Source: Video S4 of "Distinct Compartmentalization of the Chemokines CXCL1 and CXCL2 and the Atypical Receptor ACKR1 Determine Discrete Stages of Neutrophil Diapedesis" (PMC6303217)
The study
The authors use confocal intravital microscopy of cremaster muscle venules in living, anaesthetised mice inflamed with TNF, and block individual chemokines with antibodies to test what each does as neutrophils interact with the endothelium and the pericyte layer.

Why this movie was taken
It is from the part on neutrophils in the space between endothelial cells and pericytes. The mouse is Lyz2-EGFP-ki;Acta2-RFPcherry-Tg: neutrophils are GFP+ (green) and pericytes RFP+ (red). Endothelial junctions, labelled in vivo with Alexa Fluor 647 anti-CD31, are blue when displayed. TNF was injected locally; in this protocol a blocking anti-CXCL1 antibody followed 100 min later. The film opens on a 3D view of a venule, then shows one selected sub-endothelial neutrophil at high magnification, isolated from its surroundings with an Imaris isosurface. The recording covers 57 min; z stacks were taken every 30 or 60 s (method in general). The file is edited, with added text labels, so playback may not be uniform in time. No clock or scale bar is visible in the frames checked.

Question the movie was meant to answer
With CXCL1 blocked, how does a neutrophil lying beneath the endothelium behave over time, in relation to the pericytes and the endothelial junctions?

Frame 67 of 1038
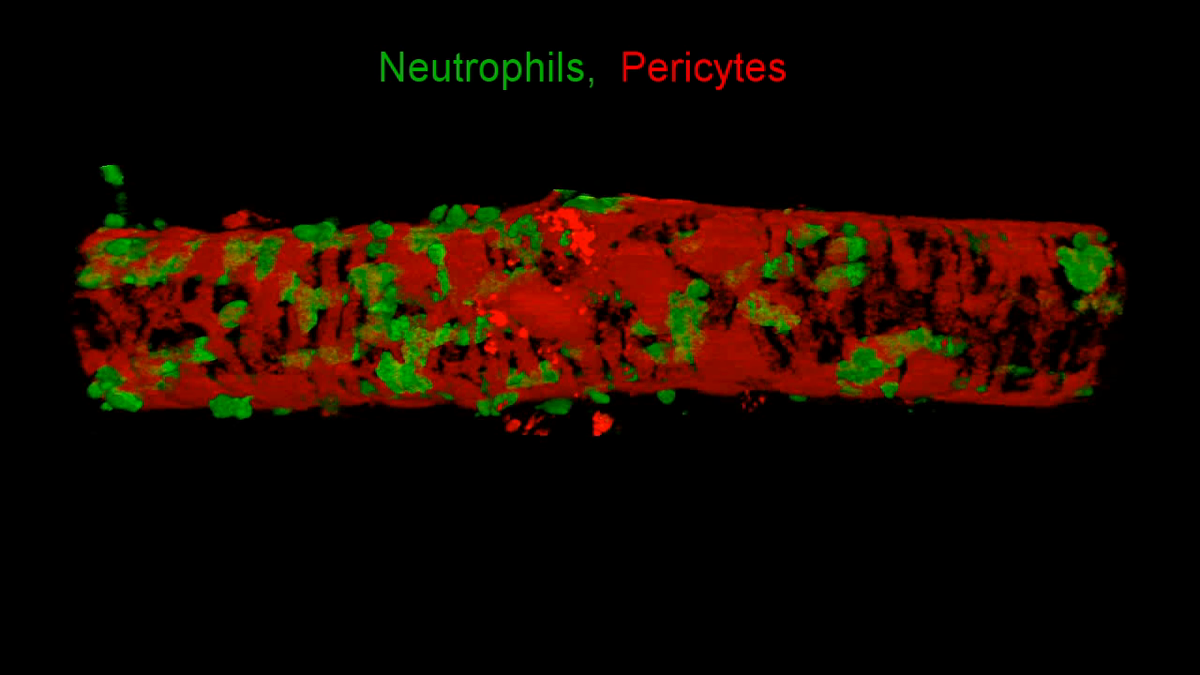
The venule wall is already inflamed, with GFP+ neutrophils crowded along most of this segment. Endothelial cells line the lumen; pericytes, reported by RFP from the Acta2 promoter, wrap around them as broad, irregular sheets and circumferential processes, leaving the dark gaps seen here.

From other work, TNF makes the endothelium capture and activate neutrophils, which crawl over its luminal surface and cross mainly at cell junctions. They then crawl along pericyte processes in the narrow sub-endothelial space, using integrins, before leaving through a pericyte gap. TNF-stimulated endothelium and pericytes can both supply CXCL1, a CXCR2 ligand. Blocking it after recruitment has begun asks whether neutrophils need it to move once beneath the endothelium.

Neutrophils are at several depths. Some have GFP blended with pericyte RFP, so they probably lie inside the pericyte layer; others shine clearly at gaps or bulge from the vessel's outer edge, and one sits just off the wall, consistent with exit. Several are elongated or irregular, as expected of cells polarising or squeezing through the wall. CD31 is not displayed, so luminal and sub-endothelial cells cannot be separated, and a single frame cannot show motility or an antibody effect.

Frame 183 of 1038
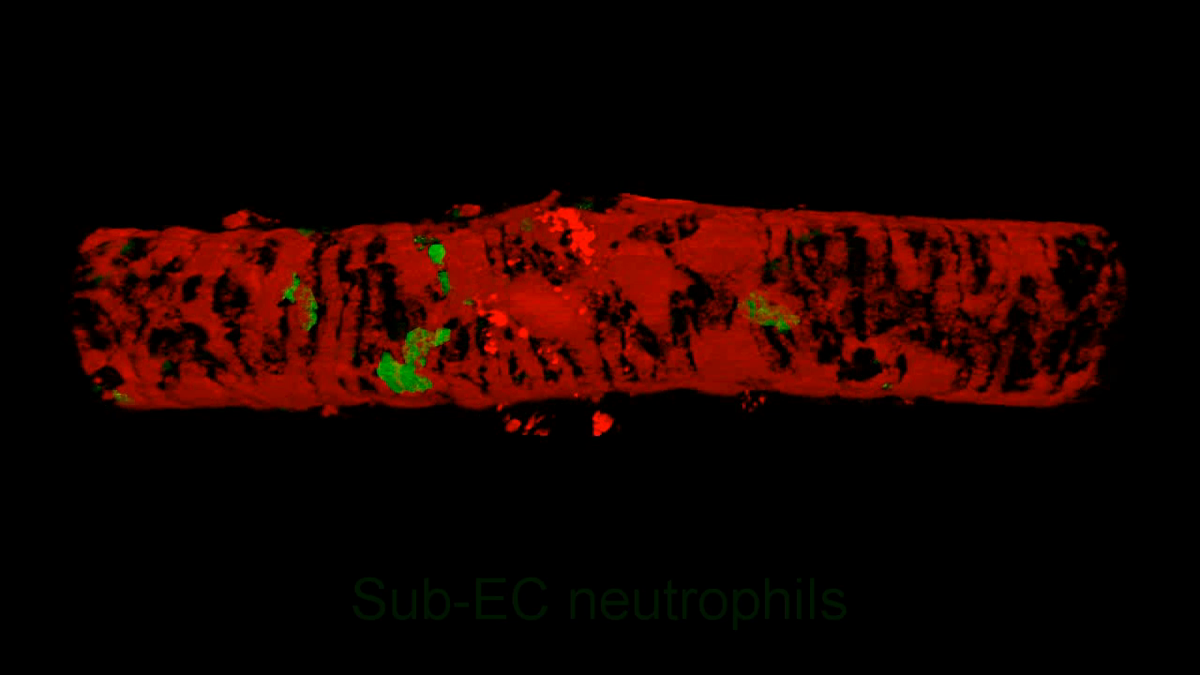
The neutrophils have not moved. Cells and pericytes hold the same shapes and positions until the authors digitally remove most neutrophils and leave those they classify as sub-endothelial, so the sudden loss of GFP is neither emigration nor an effect of anti-CXCL1.

The selection partly settles the depth question in my first note. Only a handful of neutrophils or small groups on this visible face are assigned to the space between endothelium and pericytes; the cells bulging from the outer edge are gone, as are many whose GFP blended with pericyte RFP, so blending alone did not identify this compartment. Most retained cells are elongated or irregular, as expected if they are squeezed into a thin cleft against the pericytes, and some lie partly over gaps in the RFP layer.

At this instant the sub-endothelial neutrophils are a minority, perhaps because passage through this space is normally brief. Whether CXCL1 blockade alters that passage needs time-lapse tracking.

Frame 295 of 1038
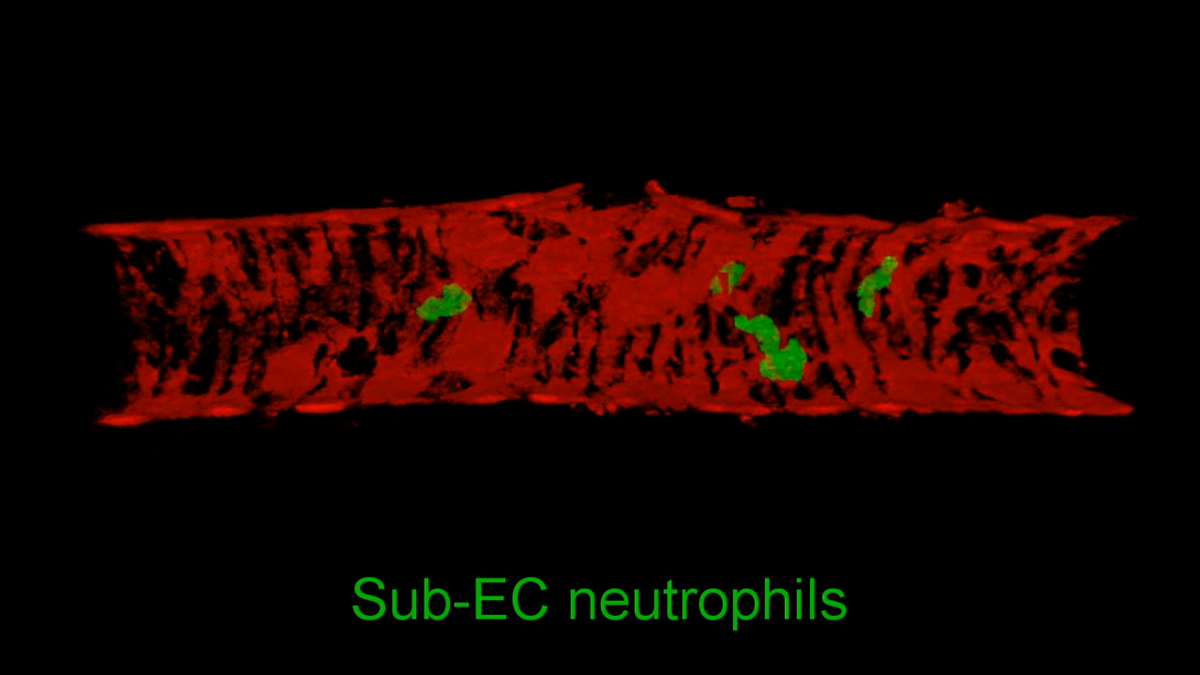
The neutrophils are not migrating here: the same few cells keep their shapes and spacing while the view swings round to the luminal side of this half-wall. That side shows how they sit against the pericytes. The isolated neutrophil that looked faint and mottled from outside is now solid, so a pericyte sheet covered it, as expected in the sub-endothelial cleft. Its earlier blended GFP reflected overlying RFP rather than a place within the pericyte layer.

The largest cell or group shows strongly from both sides, so part of it probably lies over a pericyte gap. The small neutrophil beside it does the reverse: clear from outside, but now broken up by RFP, perhaps because part of it has entered the pericyte layer. Another is stretched along the circumferential pericyte processes, consistent with pericyte-guided crawling, though a still volume cannot show it.

The endothelium that should cover these cells on the luminal side is not displayed.

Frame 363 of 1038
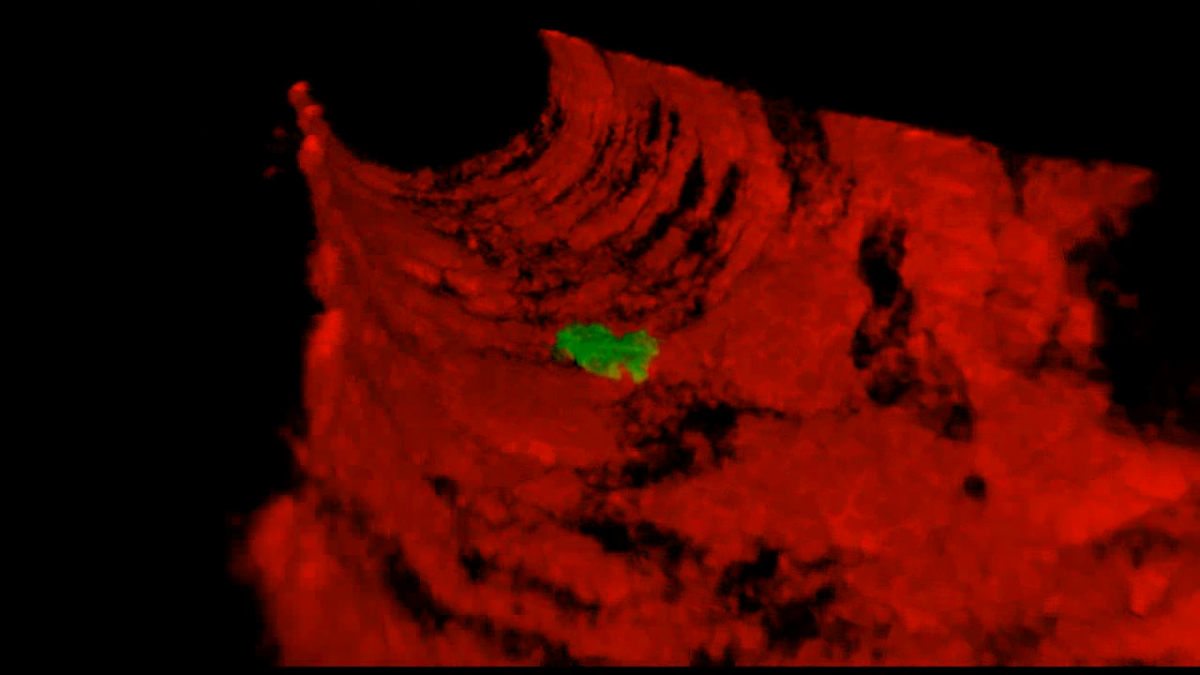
The neutrophils and pericytes have not changed; the view travels along the luminal face of the same still volume and closes in on the isolated neutrophil, probably the one to be followed.

Seen obliquely, this cell lies low against the inner face of the pericyte layer, with an irregular, lobed outline. RFP blends with its GFP only at parts of its edge, which supports a sub-endothelial position with little, if any, of the cell inside a pericyte gap. Its long axis runs more along the vessel than around it, so it is not aligned with the circumferential processes. It sits where these processes meet broader pericyte sheets, with several gaps within about a cell length. If it stays here, a lack of nearby gaps would be a poor explanation; failure to move toward or enter one would be more likely.

The small neutrophil passed on the way is clearly crossed by a strip of RFP, which strengthens the idea that it is partly within the pericyte layer.

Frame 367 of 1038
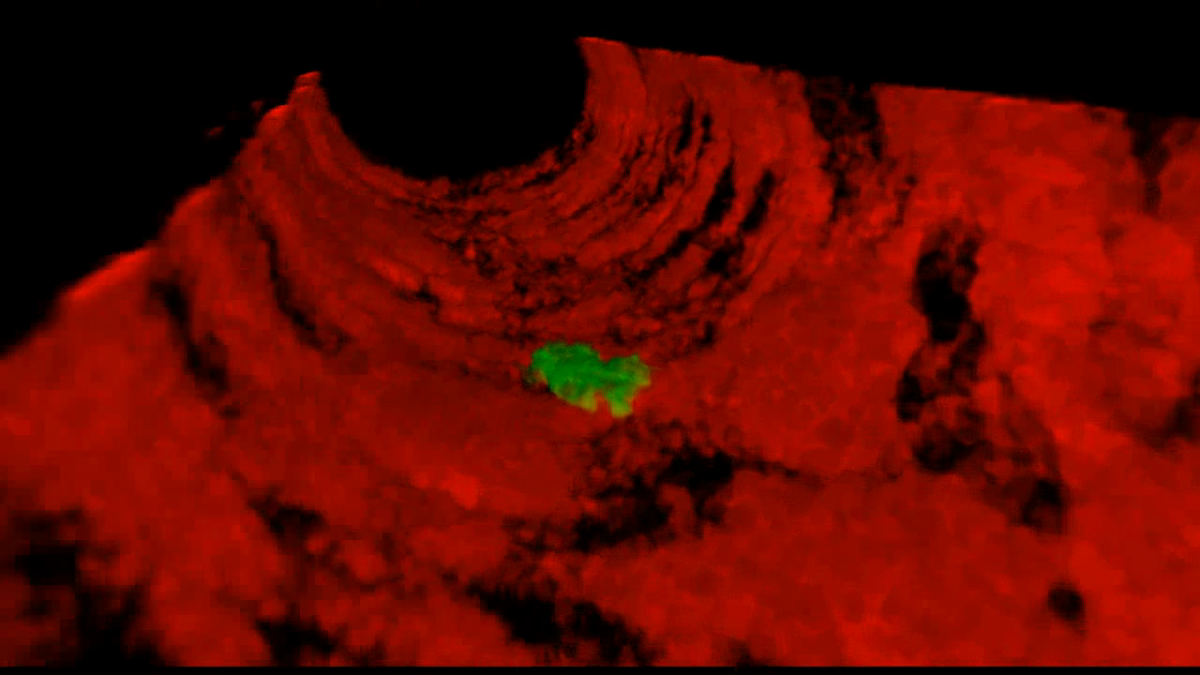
The neutrophil has not visibly crawled or changed shape. It keeps the same lobed outline and the same position relative to the neighbouring pericyte gaps while the view swings and closes in, so this interval says nothing yet about motility under anti-CXCL1.

More of the wall comes into view on the other flank, where narrow slits separate the circumferential pericyte processes. Gaps therefore lie on both sides of this cell, although the pericytes directly around it form a fairly continuous sheet. Short projections on its edge face the nearest large gap and blend with RFP at their tips. They could be pseudopods pressed against the pericytes, but only time-lapse can show whether they are active.

Looking along the vessel makes the cell seem to lie around the wall with the circumferential processes. That is foreshortening: in the earlier face-on view its long axis ran only about 20-25 degrees off the vessel axis, so the cell lies mostly across those processes rather than following one.

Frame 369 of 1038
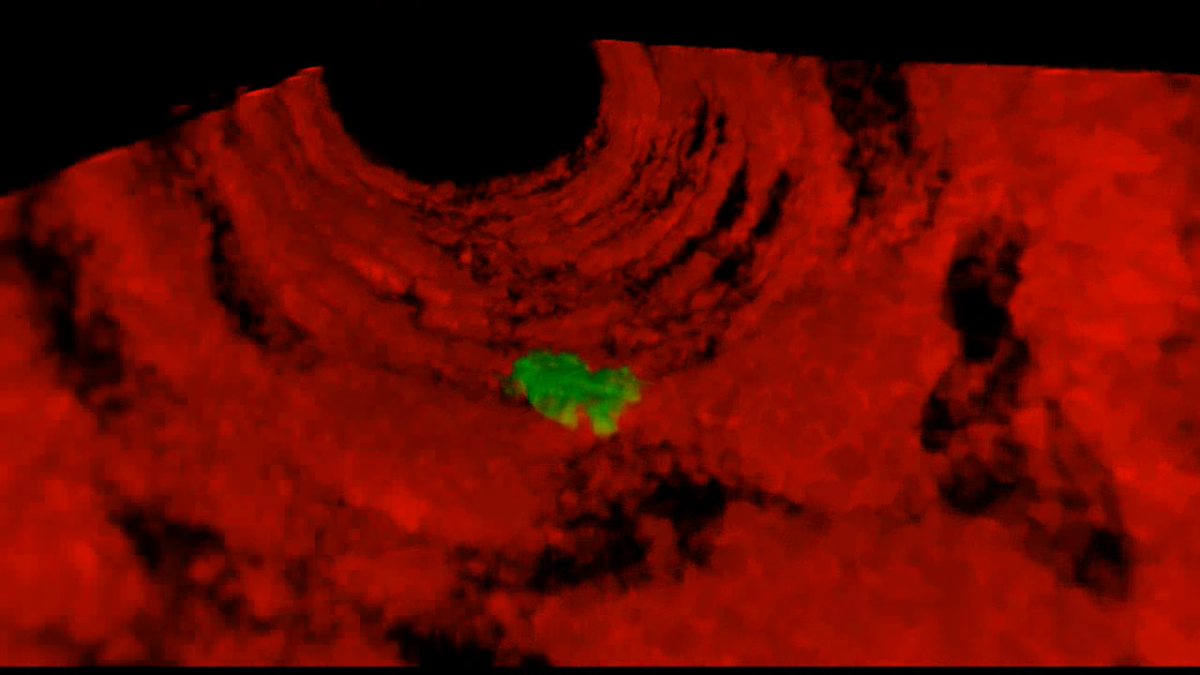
The neutrophil has neither crawled nor changed shape. Its lobes, the notch between its short projections and its distance from the nearest large pericyte gap are all preserved, while the whole wall shifts together as the viewpoint moves. This is still one moment in the cell's life, so its stillness cannot be credited to anti-CXCL1.

The pericyte layer is equally unchanged. The slits on the flank that seem to widen are the same gaps seen more face-on, not pericytes retracting or opening an exit route. The cell still rests against a fairly continuous RFP+ sheet, and GFP blends with RFP along the same edge facing the gap. That fits close contact with the pericytes, but the slight change of angle cannot show whether those tips enter the layer. I would also be more cautious about calling them pseudopods, because cutting the cell out with an isosurface can itself leave a ragged edge.

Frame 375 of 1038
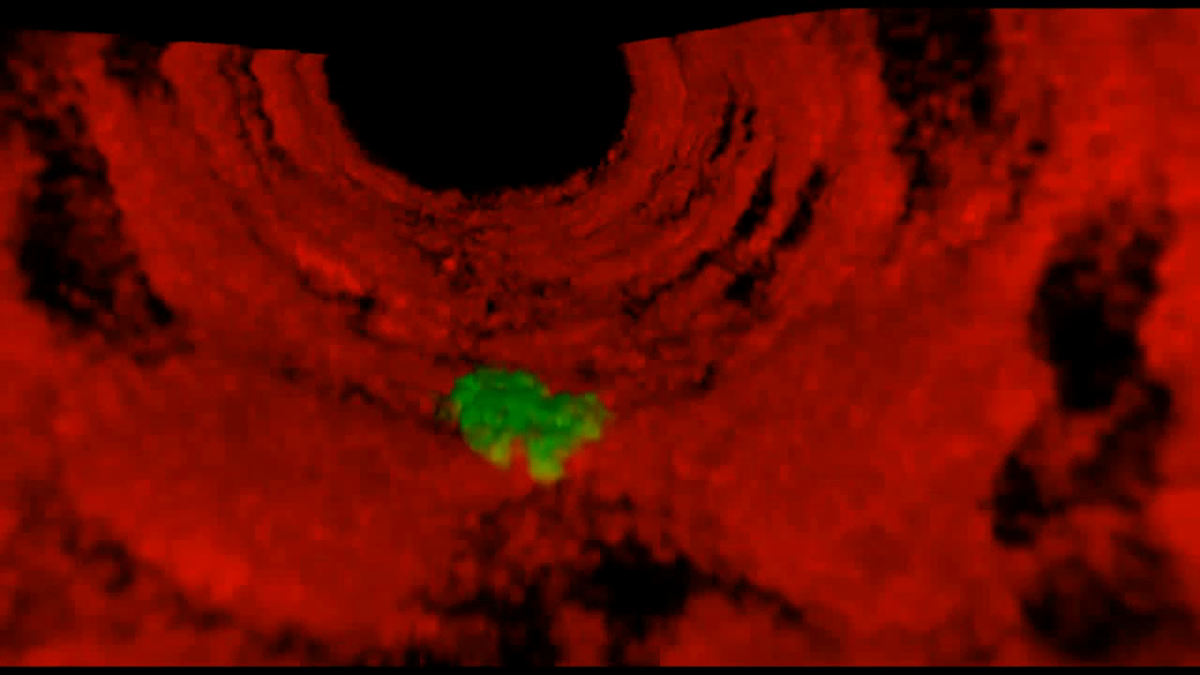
The neutrophil is still held at one moment: its lobes, notch and short projections keep the same relation to the surrounding pericytes while the viewpoint closes in and swings. The pericyte gaps that seem to grow do so together with the cell and the whole wall, so the pericytes are not contracting or opening exits, and nothing here bears on anti-CXCL1 yet.

The nearer view does show the gaps better. The large one on the flank is crossed by dimmer RFP+ strands that divide it into smaller openings. These are probably thin pericyte processes, or parts of the wall lying deeper, so the space open to a migrating neutrophil may be narrower than the gap's outline.

This view along the vessel compresses the openings beyond the cell. Seen face-on earlier, several breaks in the RFP layer lay within about a cell length, the largest of them, facing the short projections, wider in area than the cell and only about a third of a cell length away. The flank gap is farther off. Potential exits are therefore close, although some of the breaks are mottled and may not be fully open.

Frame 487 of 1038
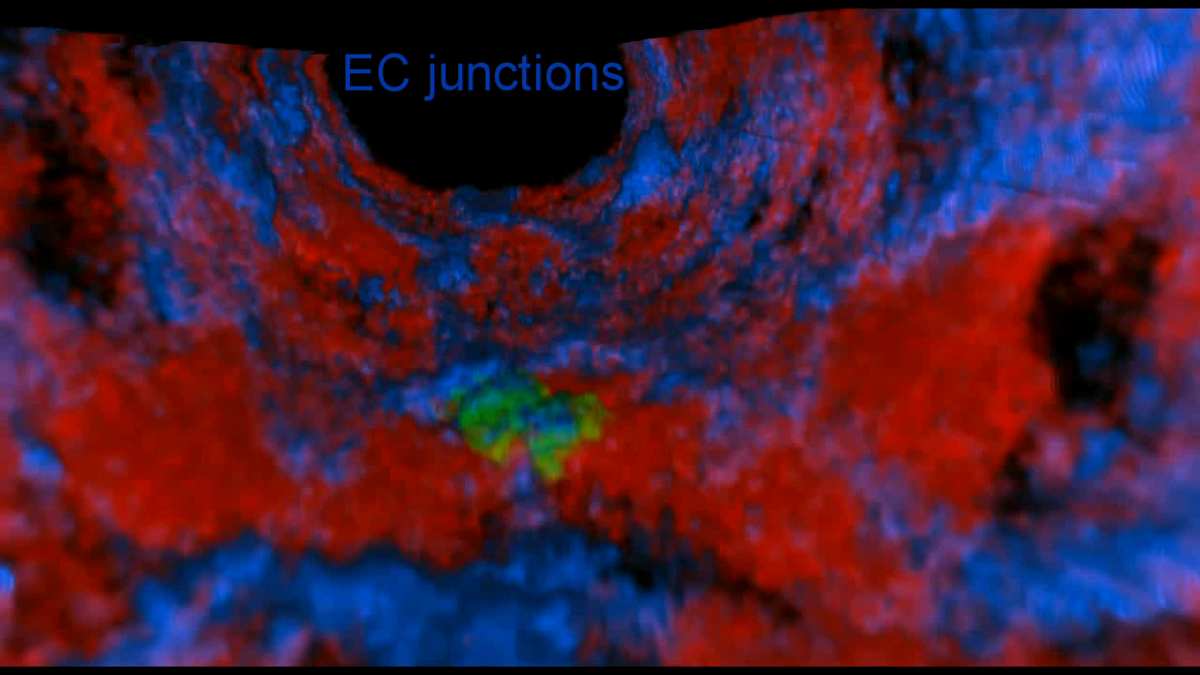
The neutrophil is still held at one moment, with its lobes and notch unchanged; what is new is the endothelium above it. CD31 appears first at its brightest spots and then across the wall while nothing else moves, so the display is being adjusted and junctions are not forming.

CD31 marks broad, irregular bands around patches where pericyte RFP shows through, probably endothelial borders around cell bodies. One band runs along the neutrophil's edge away from the large gap, and CD31 also blends with its GFP across the middle. From the luminal side this supports endothelium covering the cell, near or under a junction. It may have crossed there, but the crossing is not shown, and transparent rendering blends depths.

The large pericyte gap facing its projections is now crossed by a broad CD31 band, with dark space left between the band and the cell. Endothelium therefore spans at least part of this break in the pericyte layer. The flank gap that stays mostly dark need not lack endothelium, since CD31 here mainly reports junctions.

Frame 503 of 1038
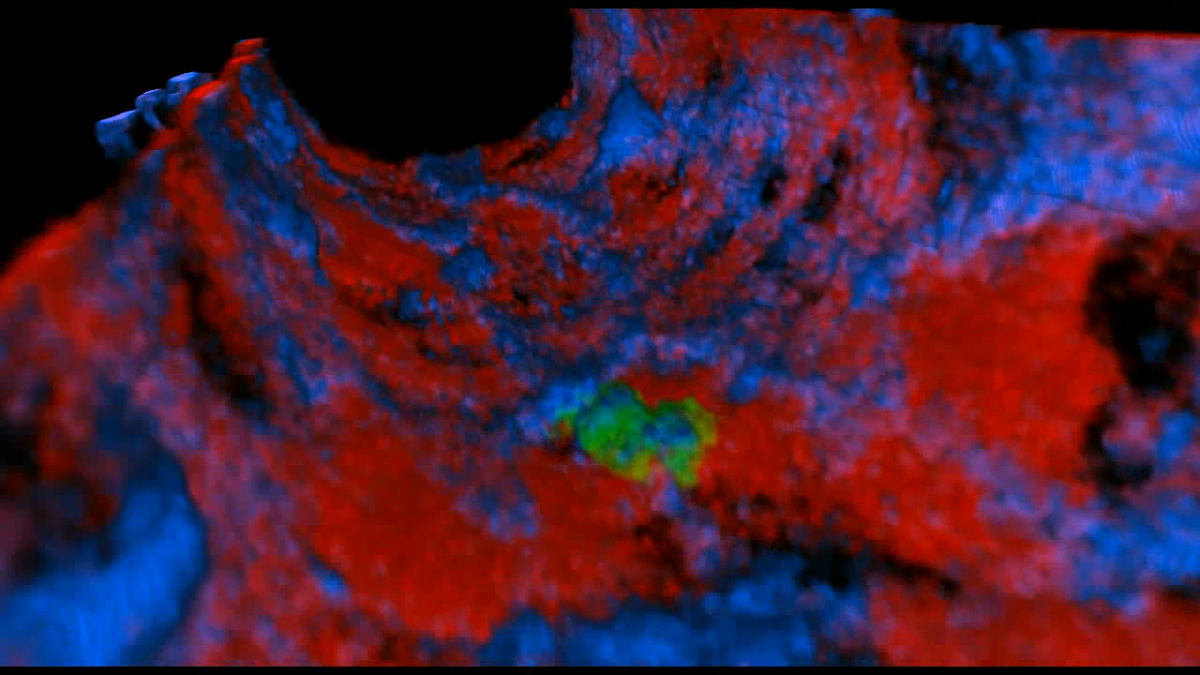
The neutrophil is still held at one moment: it keeps its lobes, notch and short projections, and neither it nor the wall changes while the view pauses and then swings toward one flank. The stillness still says nothing about anti-CXCL1.

The swing does help with depth. CD31 stays over the same central parts of the GFP+ cell, and the CD31 band keeps to the same edge, with little sideways slip. Endothelial borders therefore probably lie close against this cell, as expected in the thin cleft above the pericytes, although the change of angle is modest. GFP and RFP still blend along parts of the cell's rim, supporting pericyte contact on the other face.

Newly visible on the flank is a smooth CD31-rich area with little RFP. It belongs to the near part of the wall, which perspective enlarges, so its breadth does not show that endothelium bridges a pericyte gap there; it may be an ordinary endothelial border seen very close.

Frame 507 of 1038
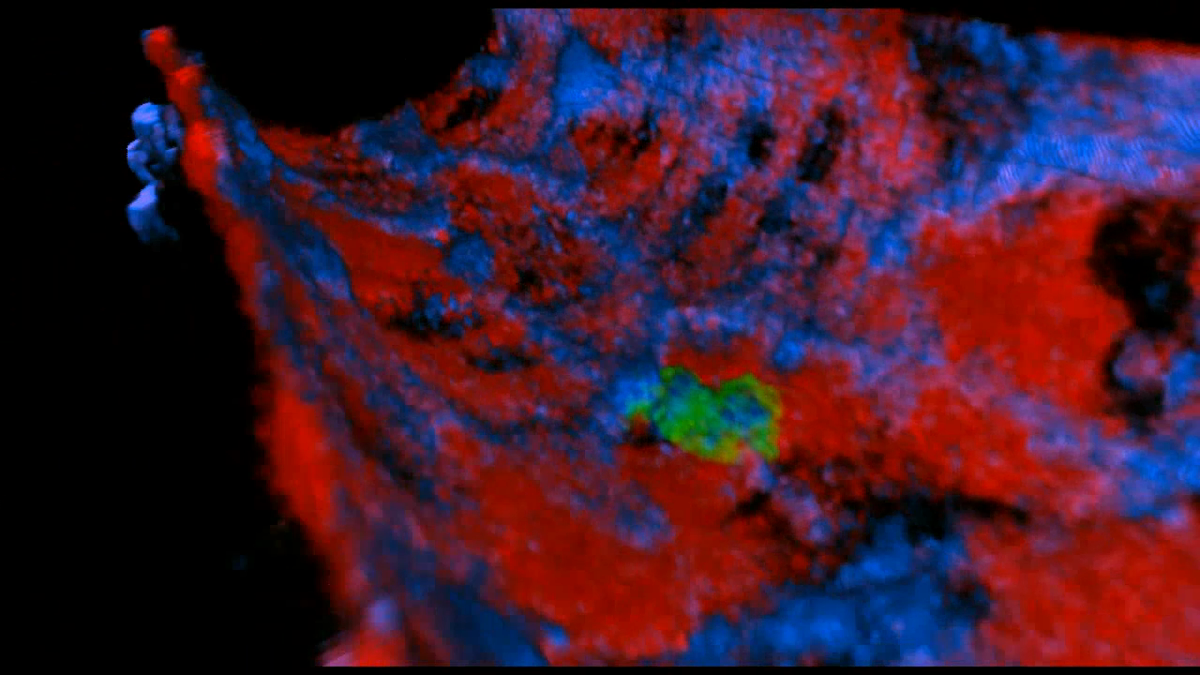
The neutrophil is still held at one moment and has neither crawled nor changed shape. The viewpoint swings further, carrying cell and wall together, so anti-CXCL1 remains untested. CD31 again stays over the middle of the GFP+ cell and its band keeps to the same edge, which modestly strengthens the case that endothelial borders lie close against it. Its short projections and the RFP blend along its rim are less distinct from here; that is foreshortening, not retraction or loss of pericyte contact.

The near flank drops out of view without any tissue being lost, and the wall's margin is now seen more in profile. RFP+ pericytes form much of its outer edge with CD31 mostly just inside, the order expected of a venule and of the narrow cleft holding this cell.

The broad CD31-rich area on that flank narrows and slides away with the near wall, as expected of a border that only looked wide because it was close.

